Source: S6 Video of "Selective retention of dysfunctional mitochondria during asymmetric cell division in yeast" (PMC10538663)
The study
The authors ask how oxidative damage inside mitochondria affects their passage from mother cell to bud in Saccharomyces cerevisiae. Their tool is Su9-DAO, a matrix-targeted enzyme that makes hydrogen peroxide when cells are given D-alanine, but not L-alanine.

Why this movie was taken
It is the unstressed control (100 mM L-alanine) of a mating assay. Two haploid Δdnm1 Δfzo1 strains, whose mitochondria can neither divide nor fuse normally, are mated to form zygotes. One parent contributes mitochondria with mtGFP and Su9-DAO (green), the other mitochondria with mtERFP only (magenta). Synthesis of both fluorescent markers was shut off with glucose before mating. Fluorescence frames are deconvolved z stacks (0.5 µm steps), taken every 3 min for 120 min at 30°C and played at 2 frames per second. Grey DIC images, showing cell outlines, were taken at the beginning and end. Single panel; no scale bar or clock is stated.

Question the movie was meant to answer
When the enzyme is not activated, how do mitochondria from each parent move and distribute in the zygote and any bud it forms?

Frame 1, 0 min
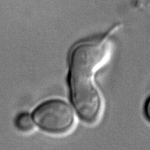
Two haploid yeast cells have mated and merged into a zygote, the elongated, bent cell whose waist marks where the partners joined. At this waist their walls were remodelled and their plasma membranes fused, so both parents' organelles can now share one cytoplasm. DIC shows no wall across the waist, although it cannot prove that the cytoplasm is continuous.

In budding yeast generally, a zygote re-enters the cell cycle and buds. Myosin V (Myo2) carries mitochondria along actin cables into the bud, while cortical anchors such as Num1 hold others back in the mother. Normally, parental mitochondria would also fuse and mix their matrix proteins. Without Fzo1 they should not, and without Dnm1 they should rarely divide, so mtGFP and mtERFP should remain tags of parental origin. Halted marker synthesis keeps new protein from blurring that record. With L-alanine, Su9-DAO should make no peroxide, so this zygote tests whether the two populations move and are inherited alike when neither is damaged.

The zygote has no clear rounded bud yet. Its wall bulges very slightly, with a dark edge, at the waist on the side opposite the deep notch; this may be a bud just starting or only a remnant of the fusion. The thin projection at one end is too narrow to be a bud. The neighbouring oval cell, touching the zygote, carries a small bud and appears to be a separate, dividing cell. DIC does not reveal the mitochondria, so their starting distribution is still unknown.

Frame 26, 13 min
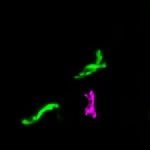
The zygote still keeps its two parental mitochondrial populations apart. The DIC image was held on screen for the first 13 labelled minutes, so this is really the first fluorescence stack, and the outline just seen is essentially current. Against it, the mtGFP/Su9-DAO mitochondria lie in one parental half, with strands gathered beside the waist, while the mtERFP network occupies the other half. A gap separates them, so each population still marks its parent's territory. This fits incomplete cytoplasmic mixing so far, or tethering of mitochondria to the cortex. It does not yet test the fusion block, because the organelles are not visibly in contact. Both populations are branched tubules rather than fragments.

One mtGFP branch points toward the waist wall opposite the deep notch and ends close to the slight bulge seen there. It may be heading for a future bud site, but no clear bud is visible, so that remains a guess.

The neighbouring cell carries only mtGFP, so it is probably an unmated cell of that parent strain. Its continuous mitochondrion spans the neck into the bud, showing that mtGFP/Su9-DAO mitochondria can be inherited in L-alanine. Because the previous frame was DIC, no mitochondrial movement can be inferred yet.

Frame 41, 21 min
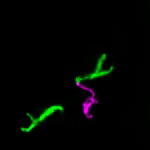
The zygote is now drawing both parental mitochondria toward one spot at its waist, on the side opposite the deep notch. Within about 3 min the mtERFP network sends out a long, thin tubule to this spot, where the mtGFP/Su9-DAO strands already end. By 18 min the two tips touch, and they stay in contact at 21 min. This directed, one-ended stretch, with most of the mtERFP network left behind in its parental half, fits Myo2 pulling along actin cables against cortical anchorage. Meeting at a shared site, beside the slight bulge in the starting outline, strengthens the guess that a bud is forming there, though no later outline confirms it. It also weakens the idea that a barrier at the waist kept the populations apart.

A pale overlap is confined to the tips, and neither marker spreads along the other's tubule. That fits contact without fusion in Δfzo1, although the contact is recent and partly below optical resolution.

In the neighbouring cell, the mitochondrion gains a side branch at its thinner end, probably inside the bud, while staying continuous.

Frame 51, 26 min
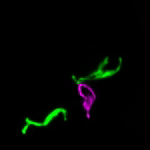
The zygote now sends mtGFP/Su9-DAO mitochondria past the point where the parental populations met. A short spur at 23 min becomes a distinct tubule by 26 min, projecting outward at the waist on the side away from the deep notch. This is probably Myo2-driven entry into a young bud; in other budding yeast, mitochondria enter small buds about 10–20 min after emergence (PMC8627559). Only an outline could confirm it here. Most of this network stays in its parental half, where one rear branch lengthens away from the waist. That half is also tilting: its mitochondria swing away from the presumed bud and now lie partly outside the starting outline, so the zygote is probably bending more sharply as the bud begins to grow.

The mtERFP population stops at the meeting site but gains a second strand there, closing an apparent loop. Because end-to-end fusion needs Fzo1, this is more likely a second tubule pulled to the same spot, or one folded back, than a true ring. The markers still abut without spreading into each other, strengthening the case for contact without fusion.

In the neighbouring cell, the branch point shifts toward the probable bud tip while a thin tubule extends at the opposite end, leaving the mitochondrion continuous.

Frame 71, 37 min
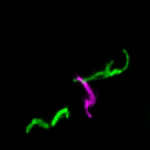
The zygote now feeds mitochondria from both parents toward the presumed bud. The mtGFP/Su9-DAO tubule reaches far beyond the waist by 29 min, recoils almost fully by the next 3-min stack, then partly re-extends at 34 min and shortens again. This stop-and-go movement suggests Myo2 pulling without stable capture at the bud tip, against tension from the anchored network. The mtERFP population no longer stops at the meeting site: its loop collapses into one thick strand by 31 min, and its tip crosses the mtGFP tubule by 37 min. The collapse supports two strands drawn together rather than a closed ring. Pale overlap stays local to the crossing, still consistent with contact without fusion.

The neighbouring cell's mitochondrion, continuous through 34 min, shows a gap at the probable neck by 37 min. Yeast lacking Dnm1 generally keep a continuous mitochondrion until cytokinesis (PMC10783438), so closure of the neck probably severed it, leaving mitochondria on both sides. A thread too thin to detect remains possible until the gap persists.

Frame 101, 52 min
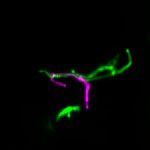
The zygote now establishes mitochondria from both parents deep in the presumed bud. After shrinking back at 39 min, the mtGFP/Su9-DAO tubule shoots outward by 42 min and, unlike before, stays extended. The mtERFP tubule follows almost the same path by 44 min. A shared Myo2-actin track with better retention in the bud could explain both, though mtERFP might also be dragged by contact. By 52 min the mtERFP tip has doubled back, probably along the wall of an enlarging bud. Its parental network pays for this: the share of mtERFP signal left in that half falls by nearly half, and from 42 min its rear end slides toward the waist. The whole network is therefore being reeled forward, and any anchor at its far end is yielding.

The populations run side by side, then separate into single-marker strands at 50 min, much stronger evidence for contact without fusion.

In the neighbouring cell, the neck gap persists and widens, making true severing more likely. One half turns and fades from 44 to 52 min, probably because its daughter cell separated and moved out of the imaged depth, rather than losing its mitochondria.

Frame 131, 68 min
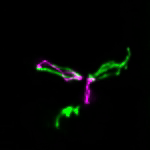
The zygote now completes mitochondrial partitioning, with both parental populations severed at the presumed bud neck. From 52 to 60 min a second mtGFP/Su9-DAO strand lengthens into the bud, and both markers reach and hold its far end, suggesting capture at the bud tip. The strands bundle tightly at the neck by 60 min, pinch into paired overlapping ends at 63 min, and are clearly apart by 65 min, with a wider gap by 68 min.

Both populations breaking at one place and time fits cytokinesis cutting them without Dnm1, as inferred in the neighbouring cell, and strongly supports this being a bud. Each side keeps both markers, so without peroxide the bud inherits from both parents while each parental half retains its own network. Distinct single-marker strands in the bud still argue against fusion.

In the neighbouring cell, the remaining mitochondrion bunches up while one end extends, probably ordinary remodelling.

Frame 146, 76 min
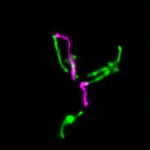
The daughter now appears to be separating from the zygote. From 68 to 73 min its mitochondria keep their position, then by 76 min both populations swing together by roughly 50° around the neck, with their length little changed. Motor transport would not rotate both so abruptly. Stage drift is excluded too, because the zygote's mtGFP/Su9-DAO half turns about 10° the opposite way, toward the daughter, and the neighbouring cell's mitochondria shift away from it in the same interval. The cells are therefore rearranging mechanically. The likely trigger is septum degradation: in budding yeast, Ace2 switches on enzymes such as the chitinase Cts1 that cut the primary septum (PMC6181423), and release can be sudden and hinge-like. It would also relax the bent zygote, but a push from the crowded neighbour is possible, and DIC is needed to confirm separation.

Both markers stay together at the daughter's far end through the swing, consistent with cortical retention. The long mtGFP/Su9-DAO strand now lies clear of the mtERFP strand along most of its length, again without marker mixing.

In the zygote, each network keeps its parental half, still touching at the waist. The neighbouring cell's mitochondrion gathers into a rounded mass with thin tails, perhaps folded tubules; its purpose is unclear.

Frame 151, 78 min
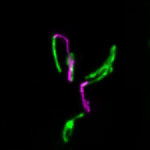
The zygote is still settling after the swing and is rearranging its retained mitochondria within each parental half. Its mtGFP/Su9-DAO half turns about another 10° toward the daughter, so the more compact, curved look of that network is partly the parental half itself straightening rather than transport. The mtERFP network thins at its bend near the waist, while its rear end lengthens away from the waist and splays into finer strands. With the daughter's mitochondria cut off, bud-directed pull has probably ended, letting tubules redistribute along the cortex, though one interval cannot separate this from ordinary remodelling. The two networks still touch at the waist, with overlap confined to the contact.

The daughter's large swing has not continued: its mitochondria shift only slightly, with the far end nearly fixed and the gap at the neck a little wider. A fast turn followed by settling fits abrupt septum release. Beside the mtERFP strand, mtGFP now forms a parallel strand, again argued to be side-by-side contact rather than fusion.

In the neighbouring cell, the rounded mass opens into a partial loop with two arms, supporting the idea that it was folded tubules rather than a swollen organelle.

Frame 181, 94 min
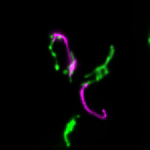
The zygote's retained mitochondria are now spreading out again. The rear of the mtERFP network first throws out a mobile side branch, which folds back and then swings outward. From 86 to 94 min its main tubule lengthens away from the waist along a smooth arc ending in a hook. It is mostly reoccupying the far end of its own half, where it lay before bud growth reeled it toward the waist. The arc suggests that it follows the cortex, fitting redistribution once the forward pull has gone; nothing here outlines a new growth site.

At 89 min a thin mtGFP/Su9-DAO tubule enters the mtERFP parent's half, by 91 min curves around to overlie that network and is gone by 94 min. The waist is therefore no strict barrier to mitochondria, and the earlier parental separation was not absolute. Rapid withdrawal fits pulling without stable anchorage.

In the daughter, interlaced mtERFP and mtGFP strands remain distinguishable. One mtGFP strand abruptly becomes beaded at 94 min. Without Dnm1, this is probably pearling from changed membrane tension, imaging stress or osmotic change, since thin links persist between some beads; it is not proof of division. A separate rounded mtGFP body, first faint at 86 min, lies near this strand's neck-ward end.

The neighbouring cell's partial loop closes into a compact bundle.

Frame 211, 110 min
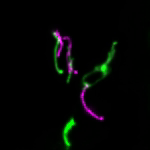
The zygote's mtGFP/Su9-DAO network is now re-forming its reach toward the waist. One of its two forward tubules, free-ended until 102 min, bends toward the other by 104 min and appears to close a loop by 110 min, where the mtERFP tip also sits. As before, crossing or abutting tips are likelier than Fzo1-independent fusion. Convergence at this site could reflect a shared cortical anchor or renewed polarity near the old bud site, but no new outgrowth is visible. From 99 min, the network also gathers into a bright, lasting knot farther back. The mtERFP hook straightens by 97 min without further advance, weakening the idea of a growth site there.

In the daughter, the beaded mtGFP strand is smooth and continuous again by 97 min, supporting reversible pearling for most of its length. However, a compact round mtGFP body persists beside its neck-ward end, set apart by a dark gap at 102 min and abutting the strand at 104 and 110 min. It was present before the beading, so it may be a fragment, perhaps made when the neck closed, or a tubule end seen end-on; division cannot be excluded. A new mtERFP branch extends back from the far end by 107 min, separate from the nearby mtGFP strand. Both parental populations persist in the daughter with distinct strands.

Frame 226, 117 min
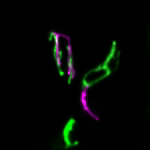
The zygote is now spreading its mtGFP/Su9-DAO mitochondria back out along its parental half. The bright knot loosens by 112 min and is gone by 117 min, its share of the zygote's mtGFP falling from about two fifths to a quarter. The rear of the network gains share, and a thin branch runs rearward beside the main bundle. The loop arms keep about the same share; their brighter look follows a rise across the image, including the neighbouring cell. The knot was therefore probably gathered tubules whose membrane and matrix flowed back mainly away from the waist. The loop itself persists, so its tips are probably held together near the waist, perhaps at a cortical anchor, rather than crossing briefly.

The mtERFP network does the reverse: its mass shifts toward the waist, leaving a thinner rear tail. It makes no advance into the other half, and no new bud-directed outgrowth appears.

In the daughter, the mtERFP branch lengthens from the far end toward the neck, alongside mtGFP. Their overlap broadens, but single-marker stretches and ends remain, favouring close bundling over fusion. The compact mtGFP body still sits at the strand's neck-ward end. Both populations thus persist in the daughter and the zygote.

The neighbouring cell's mitochondrion extends a short side branch from 112 min.

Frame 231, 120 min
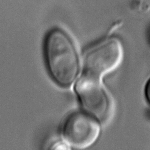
The zygote has produced a full-sized daughter, confirming that the presumed bud was real. DIC now shows a large oval cell with its own continuous outline, meeting the zygote at its waist on the side opposite the deep notch, where the slight bulge was seen at the start. The daughter mitochondria seen at 117 min fall inside this outline, so both the mtGFP/Su9-DAO and mtERFP populations were inherited. The boundary at the old neck supports completed cytokinesis, but the cells still touch, so full detachment is unproven.

The zygote still has two lobes without a visible wall across the waist. Each lobe matches one retained parental network, and the mtGFP loop ends near the old bud site, consistent with a cortical anchor there. No new bud is visible. The thin projection at one end remains narrow and received no detected mitochondria, so it is probably not a bud.

The neighbouring cell is now round and overlaps the mtERFP lobe, and a bright, poorly focused cell beside it may be its daughter.

Without peroxide, then, this zygote passed on both parents' mitochondria while keeping both. The daughter holds roughly 55–60% of the visible mtERFP signal and 40–45% of the mtGFP signal, so neither population was excluded, though one zygote cannot show whether that small difference is typical.

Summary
Mating gives the zygote two mitochondrial populations that can neither fuse normally nor divide through Dnm1, so each marker reports parental origin. Label times count the held DIC image: imaging starts at label 13 min, label 117 min is the 120-min stack, and one stack is 3 min. At 13 min each network occupies its own parental half. By 18–26 min both send tubules to one waist site, opposite the deep notch, probably pulled by Myo2 along actin while cortical anchors hold the rest back. The mtGFP tubule enters first, recoils, then stays extended from 42 min; mtERFP follows by 44 min and its parental network is reeled toward the waist. As the bud grows, the zygote's mtGFP half tilts away from it. Both markers reach the bud's far end by 60 min and are severed at the neck by 65–68 min, probably by cytokinesis. At 76 min the daughter's mitochondria swing about 50° while the mtGFP half tilts back, suggesting septum release. Afterwards both networks spread out again, one mtGFP tubule briefly entering the other half. At 120 min DIC confirms a large daughter.

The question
With the enzyme not activated, mitochondria from both parents moved to a shared medial bud, extended to its far end and were inherited, while the zygote kept both populations largely in their original halves. The movie answers this clearly for this zygote, but only partly in general. The 26 min frame shows convergence and mtGFP leading; 68 min shows both markers on each side of the neck; 94 min shows them persisting; 120 min supplies the daughter's outline. After severing, the daughter steadily holds about 57% of the mtERFP signal and 43% of the mtGFP signal. These are shares of projected, display-scaled signal, so they exclude strong bias but not a mild one, and one zygote cannot show what is typical. In the D-alanine movie (S7), by contrast, the central zygote's bud visibly receives only mtERFP, while its mtGFP mitochondria stay clumped near the neck.

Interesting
1. Both populations break at the neck by 65–68 min, without Dnm1. Cytokinesis may cut mitochondria mechanically; dnm1Δ mitochondria generally stay continuous until then (PMC10783438). I am confident of the break, less of its cause. Image a contractile-ring marker (Myo1) and a septum marker with mitochondria; blocking ring closure should delay the break.

2. The mtGFP tubule enters the bud, recoils and is retained only from 42 min, with mtERFP following its path. Bud retention may mature after transport begins, and one tubule may drag another. The movement is clear; the mechanism is a guess. Track bud-tip Mmr1 and Myo2, and test Δmmr1 zygotes or cut the leading tubule by laser.

3. One daughter mtGFP strand beads at 94 min and is smooth by 97 min. This could be reversible pearling from membrane tension, osmotic change or light stress. However, a compact mtGFP body, first seen at 86 min, persists beside the strand's end to 117 min, so a detached fragment is possible. Bleach that body with a membrane marker present to test continuity, image faster, vary the light dose and apply osmotic shifts.

